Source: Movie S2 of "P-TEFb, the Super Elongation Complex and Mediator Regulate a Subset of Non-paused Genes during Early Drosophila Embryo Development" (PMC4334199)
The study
The authors use short hairpin microRNAs expressed in the Drosophila female germline to deplete the maternal supply of transcription elongation factors, including Cdk9, the kinase subunit of P-TEFb, and examine the morphology and gene expression of the early embryos.

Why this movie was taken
It follows nuclei live in one Cdk9-depleted embryo, to complement images of fixed embryos; Movie S1 is the control without the hairpin. The mother carried a histone H2Av-RFP transgene (labels nuclei; shown in grey), the maternal Tubulin-Gal4 driver and the Cdk9 hairpin. Embryos were collected for 30–60 min, dechorionated, covered in halocarbon oil and imaged by widefield fluorescence with a 20x objective. Single panel. One image was taken every 2 min; the file has 250 frames but only about 105 distinct ones, so some repeat. No clock or scale bar is visible in the first and last frames, and total duration, exact starting age and orientation are not stated. Brightness and contrast were adjusted.

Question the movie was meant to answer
How are nuclei arranged, and how do they and the embryo's shape change over early development, when maternal Cdk9 is depleted?

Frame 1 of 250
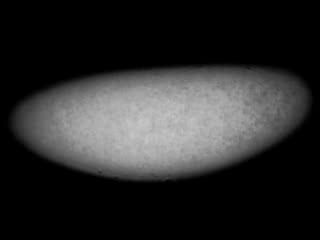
This embryo is a single syncytial cell in which nuclei normally divide without cytokinesis through 13 rapid, nearly synchronous cycles. In wild type, the early divisions occur deep in the yolky interior. Cytoskeletal forces spread the nuclei along the egg axis, and most reach the cortex around cycles 8–10, forming an even monolayer that cellularizes in cycle 14 before gastrulation.

Maternally supplied proteins and RNAs run most of this, while zygotic transcription starts weakly and surges near cycle 14. Cdk9, in P-TEFb, normally helps release paused RNA polymerase II into elongation. Depleting it in the germline could therefore impair zygotic gene expression, but also what the mother loaded into the egg, so the movie tests whether nuclei still spread, divide and support shape changes.

The embryo now appears to be in a pre-blastoderm state: no discrete H2Av-RFP nuclei are resolved at the surface, no cell outlines or furrows are visible, and the egg is a smooth ellipsoid. The diffuse, mottled glow probably combines unincorporated maternal H2Av-RFP with yolk autofluorescence. Any nuclei are probably still deep, where widefield blur would hide them, so this frame cannot show how many there are, how they are spaced, or whether Cdk9 loss has already affected them.

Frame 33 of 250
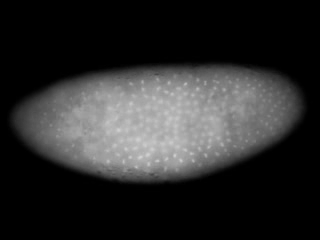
Nuclei have reached the cortex and are still cycling, so depleting maternal Cdk9 has not blocked early division or outward migration in this embryo. Blurred H2Av-RFP spots emerge from the yolk glow, shrink into small bright mitotic figures, and re-form as large, round interphase nuclei. A second mitosis is now under way: near the blunter end, nuclei have already split into smaller daughters about 8 rather than 10 pixels apart.

Nuclei at both ends condense and divide while those in the middle are still round, so mitosis is running as waves from the two poles. Such waves, driven by maternal Cdk1 and cyclins, also occur in wild type.

Coverage is somewhat uneven, with fewer resolved nuclei toward the narrower end. Incomplete axial spreading could explain this, but so could defocus on the curved surface. The blunter pole also retracts by about 2% of embryo length; similar cortical contraction occurs in normal cleavage, so this is not yet evidence of a defect.

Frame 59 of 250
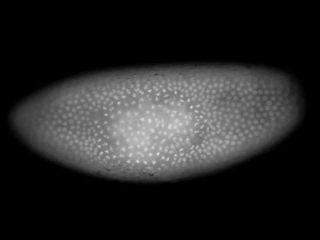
The nuclei finish the mitosis seen earlier, swell into round interphase nuclei, and enter another division that sweeps inward from both poles. Condensed and elongated H2Av-RFP figures appear first at the blunter end, then near the narrower end. Behind them, smaller, more closely spaced daughters re-form, and the two fronts now ring the mid-embryo.

A central group lags behind its neighbours: its small, tightly packed nuclei are daughters of the previous division, still re-forming when the ends condense again. As they swell, the mid-embryo thins by more than a third within about 8 min, before the new wave reaches it, and a few rod-shaped nuclei persist beside a small dark patch. Loss, fusion or outward displacement could each explain this.

Such waves reflect Cdk1 activation spreading through shared cytoplasm. This one has run for about 14 min without closing, whereas the corresponding wave in the control embryo crosses in about 4. Synchrony is therefore weak, perhaps because of Cdk9 loss, though low oxygen or temperature could contribute.

Nuclei now cover much of the narrower end, so its earlier sparseness was not a lasting failure of axial spreading. The glowing central patch is probably yolk lying closer to the cortex. The embryo remains a syncytial blastoderm, with no furrows or gastrulation visible.

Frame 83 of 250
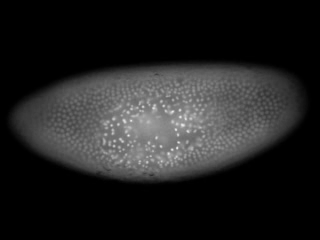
The nuclear layer completes one division and goes through most of another, but its order breaks down mid-embryo. The inward mitotic wave closes on the centre, leaving a nucleus-free gap fringed by small, crowded, condensed nuclei. Before these round up, nuclei near both ends condense again and a second wave sweeps inward, so neighbouring regions of one cytoplasm are out of phase. This strengthens the case for poor synchrony.

Toward the ends, daughters now form a dense, fairly regular interphase array. Around the centre, nuclei stay compact and bright, irregularly spaced, and the gap has widened. They may simply be late in the wave, or stalled in mitosis.

Blurred H2Av-RFP clumps and streaks around the gap suggest some nuclei are fusing or sinking. In other work, nuclei with damaged DNA or failed divisions detach from their centrosomes and drop into the yolk; that could happen here, but sinking is not directly resolved. Whether Cdk9 loss acts through zygotic transcription or egg contents remains open. The outline is unchanged, with no furrows.

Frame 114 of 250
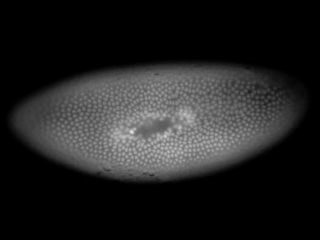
The nuclear layer completes its division and settles into a prolonged interphase, while most of the central gap closes. Most compact nuclei that ringed it give way quickly to round, packed interphase nuclei, so many were simply late in the wave rather than stalled, as I had left open.

A minority left inside the gap stay small and bright, then fade or disappear over the interval without visibly swelling. This fits nuclear fallout into the yolk, which in other work removes damaged or misdivided nuclei, although chromatin breakdown or movement out of focus is also possible.

The gap shrinks fast, then slowly, to an oblique slit with blurred, crowded nuclei and a bright clump at its rim. Neighbouring nuclei probably shift inward on the shared cortical cytoskeleton, but do not fully repopulate it.

No new mitotic wave appears for roughly 25 minutes if the distinct images are evenly spaced, suggesting the long cycle 14 interphase, when wild-type embryos cellularize. H2Av-RFP does not label membranes, so cellularization cannot be judged; no gastrulation fold is clear.

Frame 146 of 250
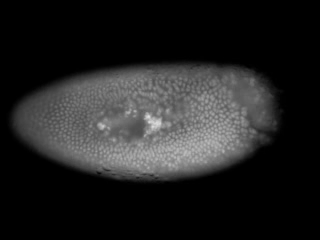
The nuclear layer leaves its quiet phase and starts large, gastrulation-like movements, but around the central defect it tears rather than seals. Movement begins only about 30 min after the last mitosis, against about 50 min in the control embryo; in other work cellularization takes about 60 min (PMC3820746), so this layer may be pulling before its cells are complete.

The gap narrows a little more at first, then within a few minutes the sheet shifts and the gap widens. H2Av-RFP material at its rim gathers into bright, lumpy clusters, probably crowded, fused or sunken nuclei. The control forms smaller mid-embryo clusters too, but its sheet stays closed over them. Nearby nuclei blur, as if that part is buckling, while those flanking the gap elongate and line up in rows, suggesting mechanical strain.

At the same time, the blunter end darkens, frays and retracts strongly, leaving a ragged edge, a nucleus-poor patch and a crease. This could be an abnormal posterior midgut invagination, if that end is posterior, or a collapse of weakly cellularized cortex; membranes are unlabelled. In the control, the corresponding end folds as an intact sheet. With no further mitotic wave for about 50 min in total, cycle 14 fits. Probably maternally loaded contractile machinery still works, but on a defective sheet.

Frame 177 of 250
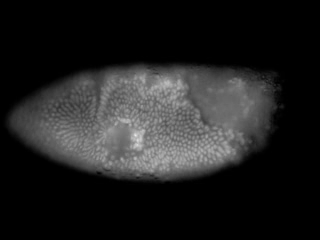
The surface layer now moves as a connected sheet, pulling away from the blunter end and folding near the narrower one. The sheet's edge retracts fast at first, then slowly, exposing a widening, nearly nucleus-free area, probably yolk. So clean an edge could reflect partial cellularization, but an actomyosin cortex holding nuclei might also peel as a sheet. Distorted germ-band movement could be dragging this edge: in the control, posterior tissue moves toward the head along the same side.

The central gap first clears, rounds up and keeps widening for about 15 min, and only then begins to narrow as it drifts toward the narrower end and flank. Its scattered bright clusters consolidate into a compact mass and a thin band along the rim, perhaps drawn together by a contractile actomyosin cable.

About halfway through, a transverse crease appears about a third of the way from the narrower end, then deepens, with nearby nuclei stretched into converging rows. Its position suggests a cephalic furrow, making that end anterior, but it comes some 25 min after the blunter end began retracting, whereas in the control both start together. In other work, embryos lacking *btd* or *eve* buckle late near this site, about 20 min into gastrulation (PMC12527948), so passive buckling now fits better.

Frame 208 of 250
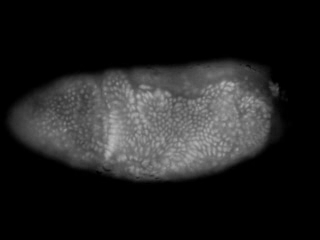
The surface layer keeps moving as a connected epithelium-like sheet, now spreading back over part of the yolk it exposed. Over roughly 25 minutes, a lobe advances around the blunter pole and the adjoining flank, with elongated nuclei aligned along its rim. By late in the interval a crease separates this lobe from the pole tissue. The earlier retraction was therefore partly reversible, though the far flank remains nucleus-poor. Distorted germ-band movement is possible, but so is recoil or rolling of the sheet.

The anterior crease deepens and lengthens across the embryo, with stretched nuclei banked along its posterior lip, and shorter folds form behind it. These could be dorsal folds like those behind the control's cephalic furrow, or buckling under compression.

Just in front of the crease, a patch of head surface dims and loses sharp nuclei, then partly recovers, as if it sinks and rises again. Around it, head nuclei change from stretched rows to sparse, small, round, bright nuclei. Control head nuclei also become sparser, rounder and brighter after gastrulation starts, so local mitosis, which normally needs zygotic *string*, is plausible; degeneration remains possible.

The old central gap shrinks while moving toward the flank opposite the exposed yolk, so closure and rotation out of view cannot be separated.

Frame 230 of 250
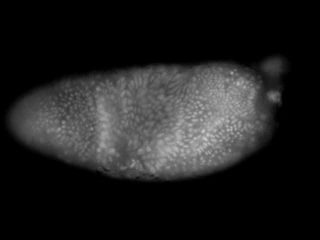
The surface sheet now covers nearly all the yolk it had exposed along the remaining flank, so the nucleus-poor area was not permanent tissue loss. Over roughly 18 minutes, if distinct images are evenly spaced, its edge advances slowly at first, then quickly, reaching the margin. Mid-trunk nuclei stretch and fan toward that edge, as expected if connected cells are being pulled. Active spreading is possible, but rolling of the whole sheet or embryo could also carry tissue over the yolk.

The lobe near the blunter pole briefly gains a sharp, nucleus-rich rim, which then merges into denser tissue. Mid-trunk nuclei dim and blur, probably because that region sinks, while the anterior fold flattens and the shorter folds behind it fade. Such transience favours buckling under changing tension, though a cephalic furrow also normally unfolds.

Posterior nuclei become smaller and brighter in places; local mitosis or chromatin condensation during cell death could explain this. Loose, shifting clumps outside the blunter pole are probably extruded cells or cytoplasm, or displaced pole cells.

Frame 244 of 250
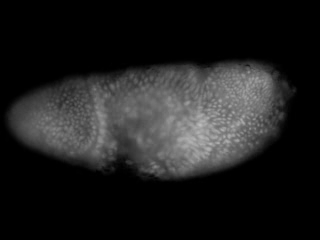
The sheet buckles more deeply in the mid-trunk while its posterior part pushes back toward the blunter pole. Over roughly 12 minutes, mid-trunk nuclei blur until only large, soft H2Av-RFP clumps remain, with surrounding nuclei stretched toward them. This fits the surface sinking and drawing in its neighbours, although thinning that exposes deeper cells or yolk nuclei is also possible. Beside it, the lower margin caves into a notch next to bright clusters probably left from the old gap, so that weak site may concentrate the strain.

The anterior crease, which had been flattening, sharpens again, so my suggestion of cephalic-furrow unfolding is weakened; fluctuating compression fits better. A second crease deepens opposite, between trunk and posterior lobe.

The posterior lobe advances steadily, its small, crowded nuclei contrasting with larger, sparser ones alongside. An extra division or tighter packing could explain this. Its scattered bright nuclei mostly fade, arguing against spreading cell death there. The extruded clumps outside the pole shrink as the lobe fills the space beneath them, but a few still project.

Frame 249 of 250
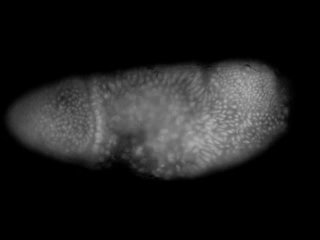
The sheet keeps deforming without settling into a recognisable germ band. Over about 4 minutes, the posterior lobe pushes further into the blunter pole. The loose clumps that still projected there now dim and are largely lost from view, probably compressed, displaced or out of focus.

The mid-trunk blur spreads posteriorly into rows of stretched nuclei, and the dark notch reaches further inward beside the remnant clusters. This favours continued sinking around the weak site, though widefield defocus cannot exclude thinning over yolk. Both transverse creases persist, as expected for a sheet under compression between advancing lobe and head.

Overall, this Cdk9-depleted embryo brought nuclei to the cortex and divided them, but with slow mitotic waves, local nuclear loss and disordered folding. The control embryo also shows polar waves and a few mid-embryo clumps, but its waves are two to three times faster and its sheet stays intact as it folds. Here the tissue remains mobile and connected, so patterning or mechanical integrity probably fails, rather than motility itself; this movie cannot separate lost zygotic transcription from altered egg contents.

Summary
This syncytial embryo begins with nuclei too deep or blurred to resolve. Maternal products normally drive cleavage, then zygotic transcription supports cellularization and gastrulation. Times use the 104 distinct images at 2 min each, about 0.83 min per file frame.

By ~26 min (frame 33), H2Av-RFP nuclei are at the cortex and dividing from both ends. At ~34–70 min (frames 42–86), two further mitoses sweep inward, each taking ~14 min, and the second starts before central nuclei recover. An irregular mid-embryo gap opens, fringed by condensed nuclei. Most of these re-enter interphase by ~94 min (frame 114), but some disappear.

After a quiet interphase of ~30 min, probably cycle 14, the sheet starts moving at ~100 min: the gap widens, bright clusters form and by ~120 min (frame 146) the blunter end has retracted. A transverse crease appears at ~132 min. The sheet re-covers most exposed yolk by ~190 min (frame 230). By ~206 min (frame 249), the mid-trunk blurs and probably sinks, the lower margin is notched, and the posterior lobe advances. Connected tissue thus stays mobile, but its folding is disordered.

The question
Partly answered. Nuclei populate the cortex and form fairly regular arrays toward both ends, but become crowded, out of phase and locally lost mid-embryo (frames 47–83). The gap mostly closes (frame 114), leaving a weak site that reopens amid clumped nuclei (frame 146). The egg outline stays smooth through cleavage, then the blunter end retracts (frame 146), and creases and a notch follow (frames 160–249), without a recognisable germ band.

The control embryo also has polar waves and small mid-embryo clumps, but its last two waves take ~4 and ~7 min, no lasting gap forms, it moves only ~50 min after the last mitosis, and it folds in order. With one embryo each and no membrane marker, the movies cannot show how typical the differences are, whether cells formed, or whether Cdk9 depletion caused each change.

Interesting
1. The central nuclei, last reached by the mitotic waves, are where loss occurs; milder clumping there in the control suggests a normal weak spot made worse. Slow Cdk1 spread may let the next cycle begin before chromosomes there separate, triggering fallout. Loss is moderately certain, its cause uncertain. Imaging a Cdk1 biosensor with centrosome and DNA-damage markers, and removing Chk2, would test this.

2. Large movements begin sooner after the last mitosis than in the control, and the sheet then tears. Contraction before cellularization is complete could explain both, but one embryo of each kind and possible temperature differences limit confidence. The gap later rounds up and its clusters gather into a rim band, resembling wound closure. Myosin and membrane reporters plus laser cutting of the rim would test both ideas.

3. A crease forms about a third of the way from the presumed anterior end, flattens, then sharpens again. Residual zygotic patterning might place a cephalic furrow, but the crease comes ~25 min after posterior retraction begins, like the late buckling of *btd* or *eve* mutants (PMC12527948), whereas the control's furrow and posterior fold start together. Confidence in the crease is high, in buckling moderate. Staining *eve* and *btd*, and comparing crease positions across embryos, would help.

